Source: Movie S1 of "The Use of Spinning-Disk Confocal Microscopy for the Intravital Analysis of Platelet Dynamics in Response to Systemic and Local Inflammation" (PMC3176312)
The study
The authors test ways of making platelets visible in living, anaesthetised mice, using an injected fluorescent antibody or a transgenic reporter, and film platelet behaviour in several tissues with and without LPS-induced inflammation.

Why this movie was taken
It is a first test of the antibody label, in the liver microvasculature of an untreated C57BL/6 mouse (no LPS). The liver was externalised onto a coverslip and filmed by spinning-disk confocal microscopy with a 10×/0.40 objective. Red: PE-conjugated anti-CD49b, injected intravenously as a candidate platelet marker; in blood, CD49b is also found on NK cells and some NKT cells. Blue: Alexa Fluor 647-conjugated anti-Gr-1, for neutrophils. Single panel, two colours overlaid. The colours are captured one after the other, so fast-moving objects may appear offset between them. Scale bar 40 µm. Frame interval and total duration are not stated; no clock is printed, and many frames in the file are repeats.

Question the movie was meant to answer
What does intravenous anti-CD49b label in the vessels of an untreated liver, and how do the labelled objects behave relative to the vessel walls and neutrophils?

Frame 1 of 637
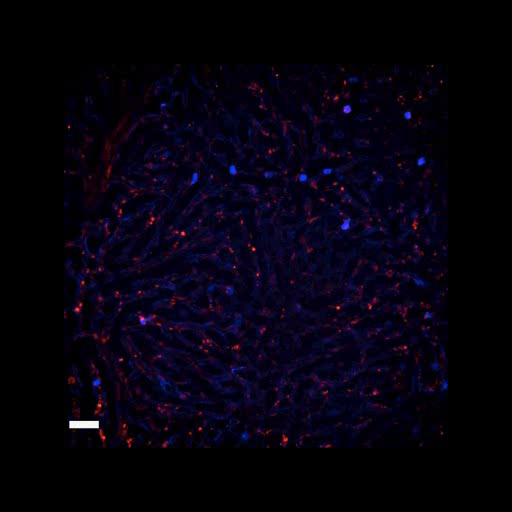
The liver's sinusoids, narrow leaky capillaries between plates of hepatocytes, carry portal and arterial blood slowly toward central venules. The sinusoids form a branching mesh here, with channels fanning from the left side, where they probably meet a larger venule; a still cannot give the flow direction. Hepatocytes are unlabelled and make up the dark gaps.

Platelets carry CD49b, the α2 subunit of the collagen receptor α2β1. In a healthy vessel endothelium hides most collagen, so firm sticking is not expected, although platelets are known to make brief touch-and-go contacts with Kupffer cells in resting sinusoids [PMC8976409]. The test is whether injected anti-CD49b marks platelets cleanly, or also NK cells, the vessel wall or phagocytes that have taken up antibody.

At this moment CD49b appears as many small puncta, a few micrometres or less, scattered singly and in short clusters along the sinusoids. Most are far smaller than leukocytes, which fits platelets, though antibody aggregates or debris held by Kupffer cells could look similar. A hazy CD49b streak in a wider vessel at the upper left may be fast-flowing label. Around a dozen bright Gr-1⁺ cells, about 10 µm across and probably neutrophils, sit mostly apart, as expected without LPS. A few also show CD49b signal, from attached platelets, uptake or overlap. Only later frames can separate adherent from flowing objects.

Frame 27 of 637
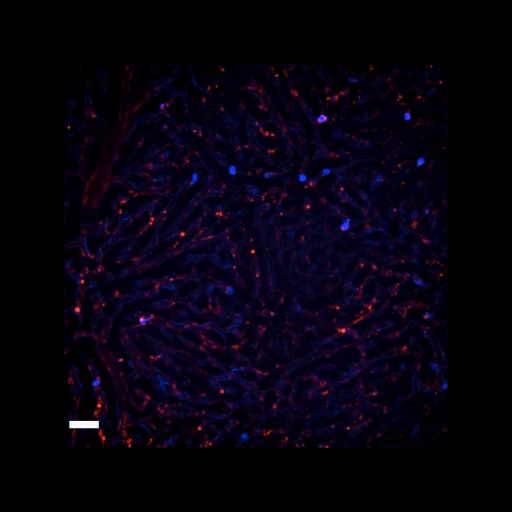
The sinusoids are holding some CD49b⁺ particles while others pass through. Several bright puncta keep their place, including those in the lower-left channels, while elsewhere puncta vanish and new ones appear, some in short rows along a sinusoid. The arrivals and losses fit platelets travelling in blood or pausing briefly. The fixed ones could be adherent platelets or label held by Kupffer cells. In the wide upper-left vessel, CD49b stays hazy and shifts in pattern, supporting the idea of fast flow blurring the particles.

Most Gr-1⁺ cells stay put, but one at the upper right holds still, moves about 35 µm in a single step, then stops again. That suggests loosening and re-arrest, although crawling is possible without a known time interval. CD49b goes with it and now shows along its edge, so chance overlap is unlikely. It may carry platelets or bound antibody, or express CD49b itself, since Gr-1 antibodies can also mark some non-neutrophils.

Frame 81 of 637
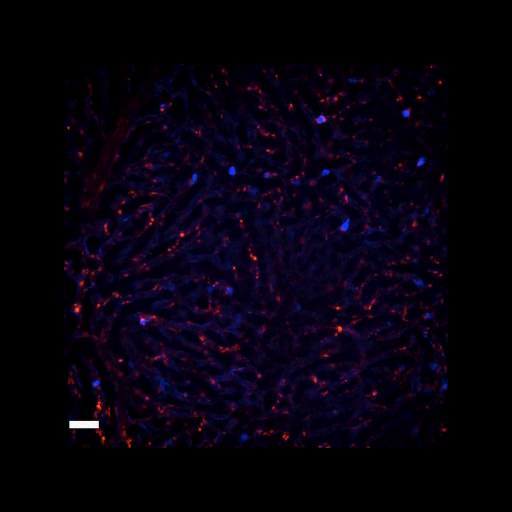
The sinusoids seem to hold CD49b⁺ particles with a range of grips: brief passage, slow creep and firm retention. In the central sinusoid, one bright punctum becomes a short row as others join it. Its brightest part ends about 9 µm farther along the channel, while a punctum just beyond hardly moves, so tissue drift is an unlikely cause. Platelets rolling or pausing against the wall would do this, though one particle replacing another could look the same. Other puncta stay only briefly, while those at the left margin persist.

Larger CD49b⁺ objects pass as well: one about 12 by 8 µm in the lower-left vessel and a round one about 7 µm across in the upper middle, each seen at a single time point. They are too big for single platelets, so NK-type cells or small aggregates may be travelling among them, with motion blur possible for the longer one.

One Gr-1⁺ cell in the upper middle stays put, then is gone from its place in a single step, probably released into flow, though leaving the focal plane is possible. Most others remain. The teardrop-shaped Gr-1⁺ cell right of centre keeps its place but loses most of its CD49b overlap, which favours a passing platelet contact over stable expression there. The double-labelled cell that jumped earlier keeps both signals, so its case stays open.

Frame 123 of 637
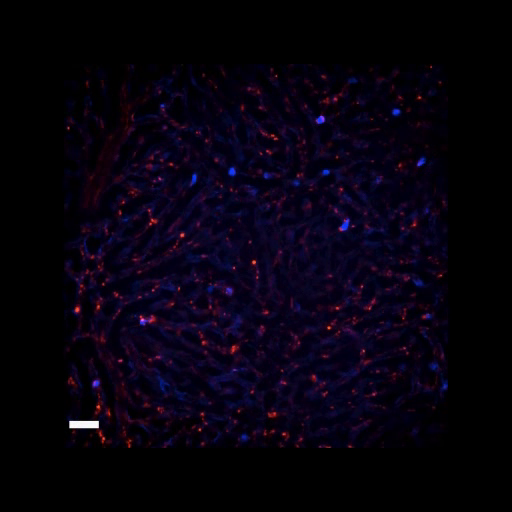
At least one Gr-1⁺ cell is now crawling along the sinusoid wall. The cell at the far upper right, probably a neutrophil, moves about 14 µm in small steps in one direction while the double-labelled cell beside it stays put. That rules out tissue drift, and flow would normally carry a detached cell much faster.

A bright CD49b⁺ object right of centre behaves similarly, creeping about 15 µm along its channel. It could be a slowly rolling platelet or small aggregate, but the steady pace also fits a crawling NK or NKT cell, as NKT cells are known to patrol sinusoids, so CD49b may not mark platelets alone. The central punctum advances about 5 µm and loses its companions, consistent with weak wall contact.

The teardrop-shaped Gr-1⁺ cell regains CD49b puncta at its edges, strengthening the case for repeated, brief platelet contacts. At the lower left, CD49b beside a fixed Gr-1⁺ cell keeps rearranging, and a momentary streak there suggests blood still flows past.

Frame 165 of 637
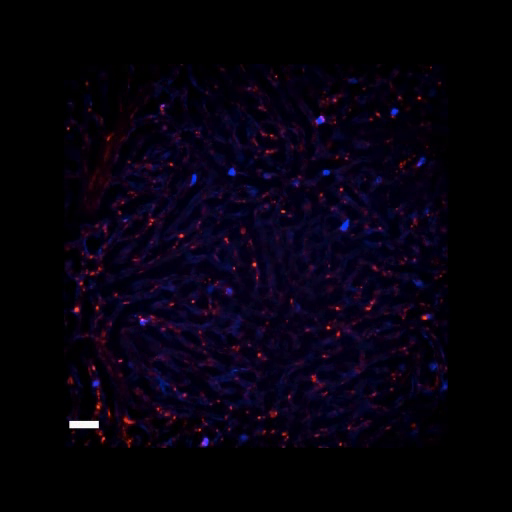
The sinusoids clear most of the CD49b⁺ particles they slow, while Gr-1⁺ cells hold on far longer. In a curved sinusoid below centre, CD49b⁺ puncta line up in a row, persist for a while, then largely disperse. A growing thrombus would have kept enlarging, so this looks more like platelets pausing briefly, perhaps where flow slows.

A different kind of CD49b⁺ object settles left of and above the central punctum late in the interval: round, cell-sized at about 8 µm, evenly dim and without bright Gr-1. It stays for the remaining time points, so it is not flowing past. An NK or NKT cell is the likeliest reading, since a platelet is too small and an aggregate would probably look lumpier.

A new Gr-1⁺ cell with CD49b overlap arrives abruptly at the lower edge about midway and stays, as expected if a flowing cell arrested, though it could have moved into focus. The overlap persists while the cell is still, so colour offset from motion is unlikely; attached platelets are possible, but so is CD49b on the cell itself.

The teardrop-shaped cell again loses its CD49b puncta, and the fixed cell at lower left loses much of its neighbouring cluster, so those contacts are reversible. The upper-right crawler has nearly stopped, moving only about 2 µm. The central punctum creeps about 4 µm, still weakly held.

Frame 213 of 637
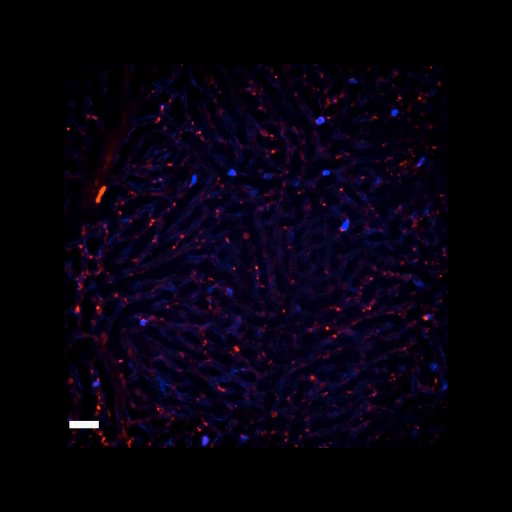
The wide upper-left vessel is now carrying a large CD49b⁺ object, seen only in the latest frame, about 22 µm long, 6–7 µm wide and lying along the vessel. A single platelet is too small for this. It is probably an NK-type cell or a platelet aggregate stretched by motion in fast flow, as the vessel's blurred label already suggested. A clump pausing at the wall would need to persist in later frames. The round, cell-sized CD49b⁺ object near the centre behaves quite differently: it has begun to creep, about 7 µm toward the central punctum, in the same direction that punctum moves, as a crawling lymphocyte might.

The double-labelled cell at the upper right stays put but loses about half of its CD49b signal partway through the interval. The arrested cell at the lower edge dims in CD49b too, while the teardrop-shaped Gr-1⁺ cell gains a small punctum at its edge. This tips both double-labelled cells toward reversible platelet contact rather than stable expression of CD49b.

The upper-right crawler ends almost where it began, but only after backtracking about 12 µm along its former path and returning. Flow would not carry a cell both ways, so this is active crawling, as a searching neutrophil would do. Other Gr-1⁺ cells hold. The central punctum creeps about 5 µm and dims, with no sign of a thrombus building around it.

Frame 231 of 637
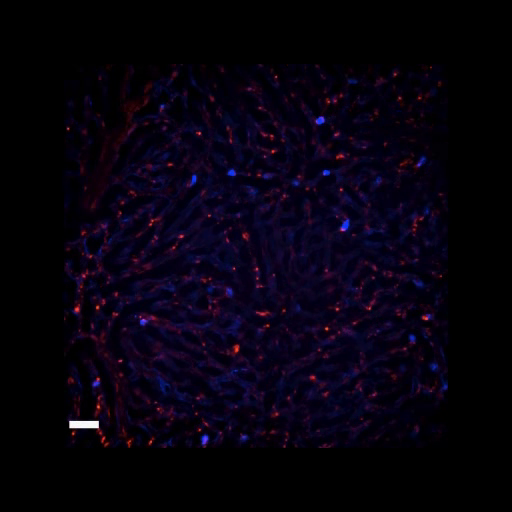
The wide upper-left vessel has carried away the large CD49b⁺ object: it is gone by the next distinct time point, leaving only the shifting haze. This weakens the idea of a clump held at the wall and favours a cell or aggregate passing in flow, though its identity is unresolved.

Gr-1⁺ cells are exchanging with the blood too. The upper-right crawler reverses once more by 6–7 µm, then vanishes in one step while its neighbour stays, probably released into flow, although it could have left the focal plane. Another Gr-1⁺ cell appears in a lower-right sinusoid, as expected for a new arrest.

CD49b⁺ puncta keep pausing and leaving. The central punctum dims and then partly recovers while it edges only a micrometre or two along its channel, and a short CD49b⁺ streak appears in a channel below. A second Gr-1⁺ cell, farther down the lower-left vessel edge, gains a bright CD49b⁺ punctum at its margin without moving, again consistent with transient platelet contact, while the double-labelled upper-right cell remains without much CD49b.

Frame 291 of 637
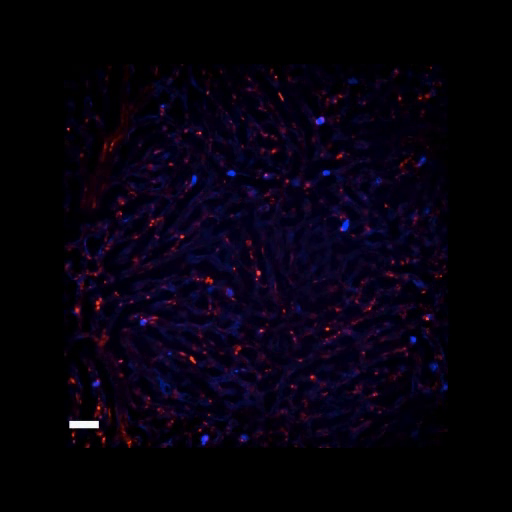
The sinusoids gain and lose small CD49b⁺ clusters in different channels, as expected if platelets collect briefly where flow or wall contact slows them. Left of centre, puncta gather into a cluster about 10 µm across that then holds without clear further growth. Another forms at the left margin, while the cluster below centre spreads and then fades. Label taken up by Kupffer cells should not disperse so readily, although it could explain the lasting clusters.

In the central sinusoid, the bright punctum keeps creeping, about 5 µm further and brighter than before, so its slow advance is sustained rather than a single slip. The round, cell-sized CD49b⁺ object behind it follows in the same direction by about 9 µm. The two stay apart while puncta nearby do not shift, so this is slow travel along the wall and not tissue drift. For the round object, crawling by an NK or NKT cell fits well; other work describes NKT cells crawling slowly along sinusoids [PMC7527534].

The Gr-1⁺ cells hold their places, including the recent lower-right arrival, which supports firm arrest there. The teardrop-shaped cell gains CD49b overlap, then loses most of it without moving, again favouring brief platelet contact.

In the wide upper-left vessel, the haze resolves into several streaks along its axis, supporting rapid passage of labelled particles. A roughly 10 µm elongated CD49b⁺ object newly seen in a lower sinusoid could be a small aggregate or an NK-type cell.

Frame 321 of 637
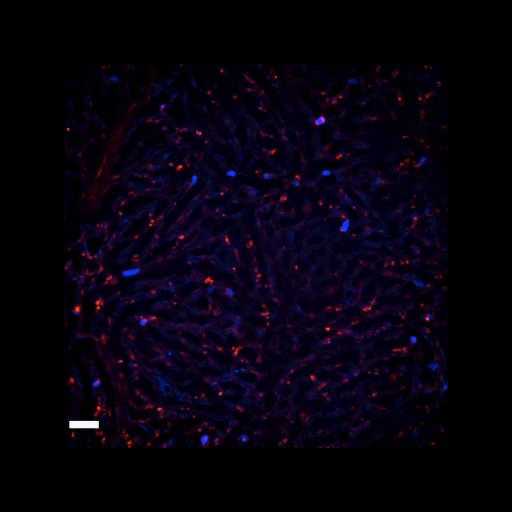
The liver is still exchanging Gr-1⁺ cells with the blood without visible recruitment of more cells to a common site. One, probably a neutrophil, appears at the upper left early in the interval and holds its place, as expected for a new arrest. Another, about 24 µm long, lies along a channel at the left only in the latest frame. It could be a cell smeared by flow or one stretched within the vessel; later frames must show whether it stays.

The double-labelled upper-right cell regains CD49b at its edges without moving, while a Gr-1⁺ cell in the upper middle loses its CD49b spot. This again favours reversible platelet contact over stable expression.

The elongated CD49b⁺ object in the lower sinusoid is gone by the next distinct time point, so it was passing or only briefly held. The central punctum has faded, and a short row of puncta occupies a channel below it. The left-of-centre cluster persists without growing, as weakly retained platelets or Kupffer-held label would, rather than an expanding thrombus.

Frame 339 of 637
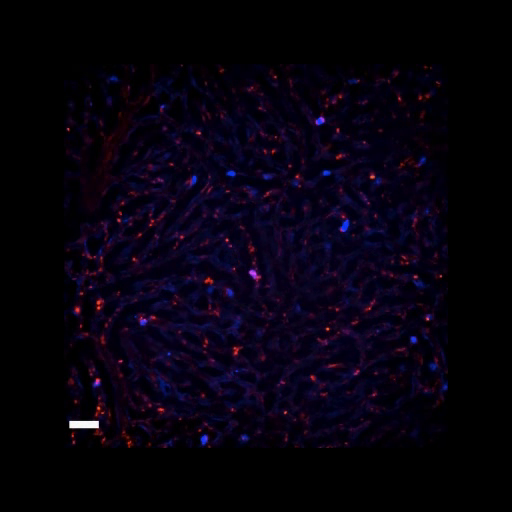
A Gr-1⁺ cell carrying CD49b has come to rest in the central sinusoid, the clearest arrest so far. It first appears there elongated, with CD49b at one end and Gr-1 at the other, moves about 24 µm toward its Gr-1 end, then rounds up and holds. The separation fits successive colour capture of a moving cell, or CD49b trailing behind it; once it stops, the labels overlap across much of its body. It could be a neutrophil coated with platelets, but CD49b on the cell itself, or antibody bound nonspecifically, fits at least as well. The earlier platelet-contact explanation may therefore not cover every double-labelled cell.

The long Gr-1⁺ cell at the left is gone by the next distinct time point, so it was probably passing in flow. The elongated Gr-1⁺ cell in the upper left gains CD49b at its edge as streaks appear in a nearby channel, again suggesting brief platelet contact, and a fixed cell in the lower left gains some too. The row of puncta below the centre disperses, while the left-of-centre cluster stays without growing.

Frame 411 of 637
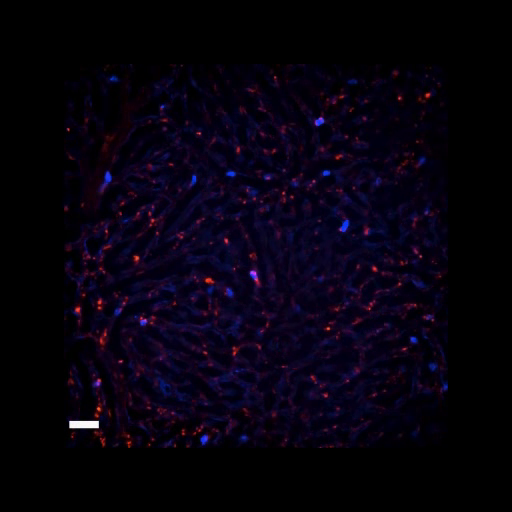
The central Gr-1⁺ cell stays arrested while its CD49b becomes more restricted. Overlap that covered much of the body gives way to a Gr-1-dominated core, with CD49b mainly at one edge and trailing along the channel. This weakens the earlier suggestion of uniform CD49b expression and favours platelets, or platelet fragments, held on a neutrophil, although bound antibody gathered at one end could look similar. The round, cell-sized CD49b⁺ object keeps creeping toward this cell, about 9 µm closer.

Another Gr-1⁺ cell, probably a neutrophil, appears at the left partway through. It does not simply arrest: it creeps about 12 µm along its channel beside the fan of sinusoids, in ever smaller steps, as a crawling cell would. A second, with a tail about 25 µm long overall, is in the wide upper-left vessel only in the latest frame. It could be drawn out by flow or tethered to the wall; persistence would decide.

Other Gr-1⁺ cells mostly hold. The elongated upper-left cell again loses its edge CD49b early on, while the one in the lower left becomes heavily overlapped with CD49b, so contacts form and break on different cells at once. The left-of-centre CD49b cluster persists without growing, while smaller puncta keep exchanging, so no thrombus is evident.

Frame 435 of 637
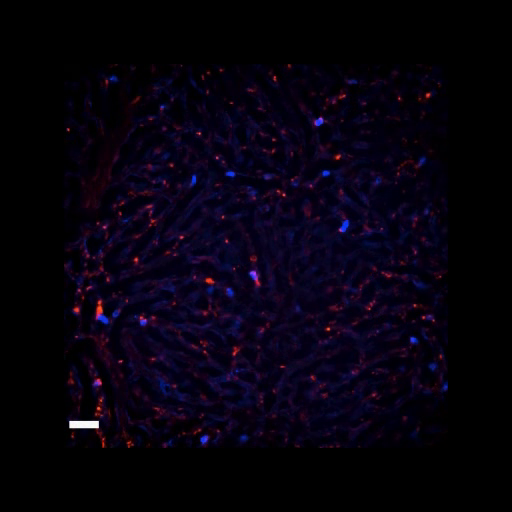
A Gr-1⁺ cell with CD49b signal beside it has entered a channel at the left margin, seen only in the latest frame. About 14 µm separate the centres of the two signals, much as when the central double-labelled cell arrived, so successive colour capture of a moving, double-labelled cell fits. However, CD49b puncta were already sitting in that channel and have now brightened and merged into a longer patch, so a neutrophil pausing beside retained platelets fits too. If the labels come to overlap once it stops, the first reading gains. The small Gr-1⁺ cell just next to it keeps creeping, now only about 3–4 µm.

The tailed Gr-1⁺ cell in the wide upper-left vessel is gone by the next distinct time point, favouring passage or brief tethering over firm arrest. The central cell stays arrested with CD49b still trailing from one edge, a longer-lasting association than the contacts elsewhere, though its CD49b is slowly declining. The round CD49b⁺ object creeps another 5 µm toward it. One bright CD49b⁺ cluster at the left shrinks and a patch in a channel below clears early, while the left-of-centre cluster persists without growing, so weak, reversible holding still dominates.

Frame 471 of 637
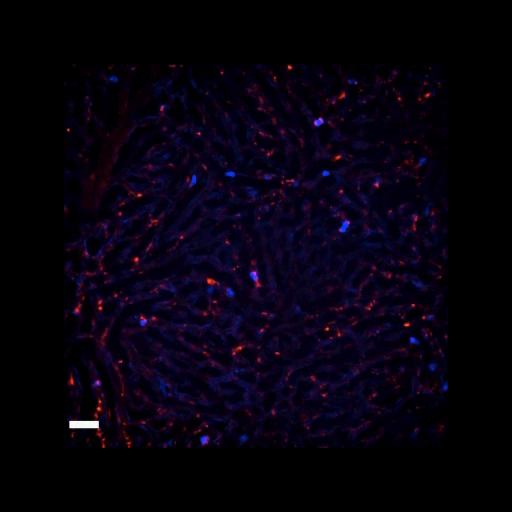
The Gr-1⁺ cell in the left-margin channel was passing, or only briefly held. It is gone by the next distinct time point, and the long CD49b patch beside it goes too, leaving two small puncta that then stay. Their joint loss favours one moving cell carrying both labels over a neutrophil stopped beside retained platelets. Because it never came to rest, the overlap test fails, and coating by platelets cannot be separated from CD49b on the cell itself.

Nearby, CD49b⁺ puncta line up along the curved channel midway through the interval, then give way to a fainter streak, as expected for platelets slowing and moving on. The small crawling Gr-1⁺ cell beside that channel moves about 3 µm more, then disappears at the last step, probably released into flow, though loss of focus is possible. Like the earlier upper-right crawler, it patrolled for a while and then left.

The arrested central cell keeps its trailing CD49b. The upper-right and lower-edge Gr-1⁺ cells show more CD49b without moving, again suggesting reversible platelet contact. The left-of-centre cluster still does not enlarge, so no thrombus is evident.

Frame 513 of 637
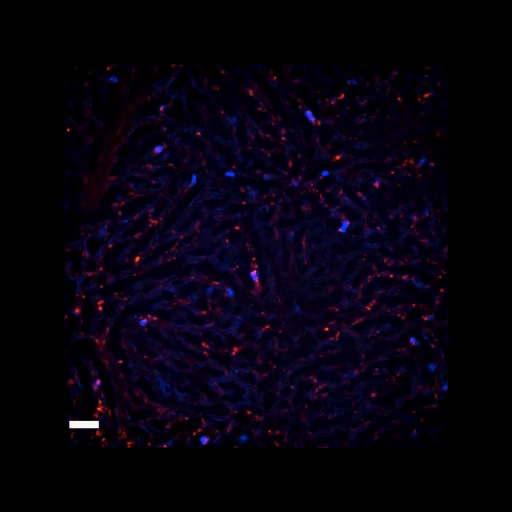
The sinusoid has released the left-of-centre CD49b⁺ cluster that had persisted for so long: it is still there early in the interval, then disappears in one step while the Gr-1⁺ cells beside it stay put. Loss this abrupt makes label inside a Kupffer cell less likely and favours loosely held platelets, or possibly a single CD49b⁺ cell, returning to flow.

The double-labelled upper-right cell also loosens. It holds until the last step, then shifts about 15 µm and appears elongated, with CD49b concentrated at its rear, near its former position. This could be a neutrophil dragging or shedding attached platelets, but colour offset would look similar if it is still moving. A new Gr-1⁺ cell with some CD49b overlap appears at the upper left at the same step; whether it has arrested is unknown.

The central cell stays arrested, and the round, cell-sized CD49b⁺ object that has crept along its sinusoid since early in the film now reaches it and comes to lie against its upstream-facing edge, the side it approached from. CD49b at that edge rises as it closes in, while puncta come and go in the channel behind. The rise therefore need not mean more attached platelets; a lymphocyte halted by a neutrophil that narrows the channel fits as well. The elongated upper-left Gr-1⁺ cell again loses its neighbouring CD49b.

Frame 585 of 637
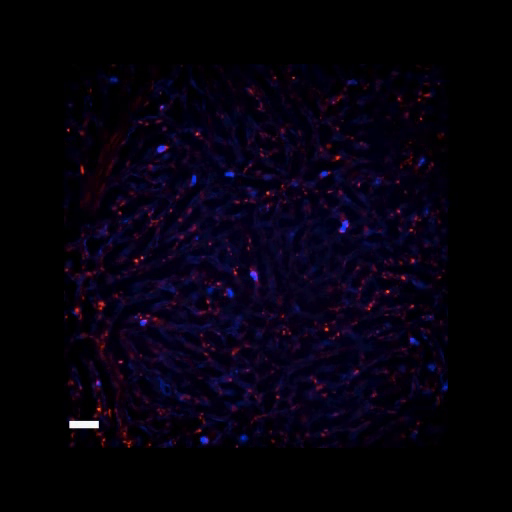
The sinusoid has let go of the double-labelled upper-right cell: already stretched and shifted, it is gone by the next distinct time point, most likely released into flow. The elongation with CD49b at its rear was therefore probably part of detachment, though motion between colour captures may have exaggerated it.

The new upper-left Gr-1⁺ cell has been retained, and it creeps only about 4 µm in small steps, as slow crawling would produce. Its CD49b moves from one side to a spot at the opposite edge, which favours attached platelets over uniform expression.

The arrested central cell loses roughly a third of its CD49b, mostly the brightest edge patches, and the puncta in its channel thin out, while it keeps its place and Gr-1 signal. The round CD49b⁺ object stays against it and dims, having stopped its long creep there. The lower-edge cell also loses some CD49b without moving, so neutrophil arrest apparently does not require continued platelet contact.

A CD49b⁺ object about 12 µm long lies beside the wide upper-left vessel at the last two time points, brightening and shifting only about 5 µm between them. It is too large for a single platelet, and its slow shift suggests an aggregate or NK-type cell pausing rather than racing past.

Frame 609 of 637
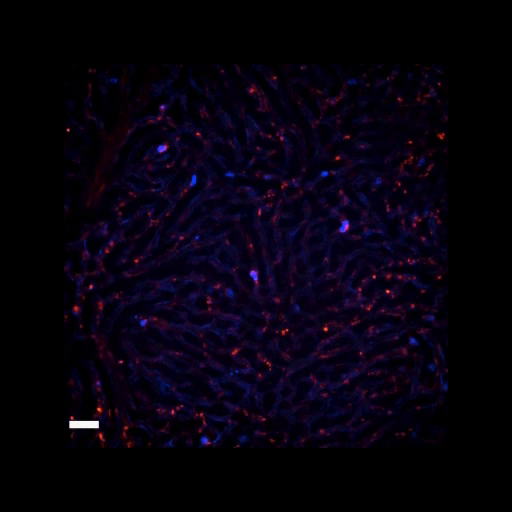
The sinusoids keep passing CD49b⁺ objects too large for single platelets. The one beside the wide upper-left vessel leaves, and others, roughly 7–16 µm long, then appear briefly near that vessel, at the left margin, in the upper middle and in a lower-left sinusoid. The left-margin object may have paused, but none of them remains at the end. NK-type cells or small platelet aggregates fit, with motion stretching the longest, so CD49b probably does not mark single platelets alone.

At the last step, several Gr-1⁺ cells dim in place and the mesh looks different, suggesting a small focal shift. The loss of puncta around the fixed lower-left Gr-1⁺ cell at that step is therefore weak evidence for platelet detachment. The Gr-1⁺ cell right of centre gains CD49b along one edge at the same step, which is compatible with renewed platelet contact.

The central, upper-left and lower-left Gr-1⁺ cells all stay arrested, and no growing thrombus appears.

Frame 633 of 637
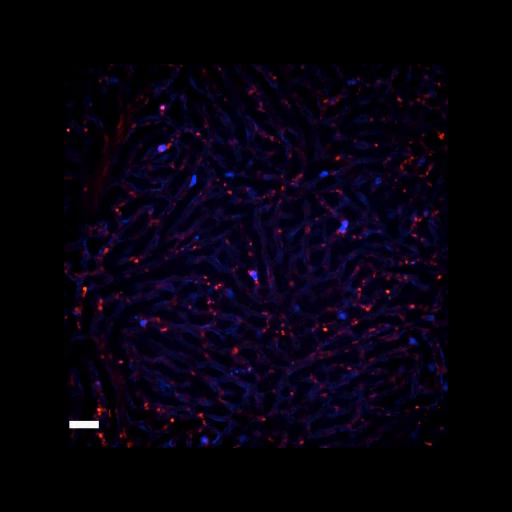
The sinusoids are admitting another Gr-1⁺ cell, probably a neutrophil, that carries no obvious CD49b. It appears elongated right of and below the centre near the end of the interval. At the last step a rounder Gr-1⁺ cell sits about 40 µm away, so it may be one cell being carried along and slowing, or two cells in succession; arrest is unproven. If it is one cell, platelet cover is not needed for entry or slowing. A smaller object with both labels passed nearby earlier and was gone by the next distinct time point.

Contacts on settled cells keep reversing. The Gr-1⁺ cell right of centre loses part of its recently gained edge CD49b but keeps a patch at one end, while the arrested central cell regains small CD49b⁺ spots at its margins, and neither moves. This favours exchanging platelets over fixed CD49b expression.

A short row of puncta below the centre disperses early, while a few bright puncta persist, so weak and firm retention still coexist, without a growing thrombus.

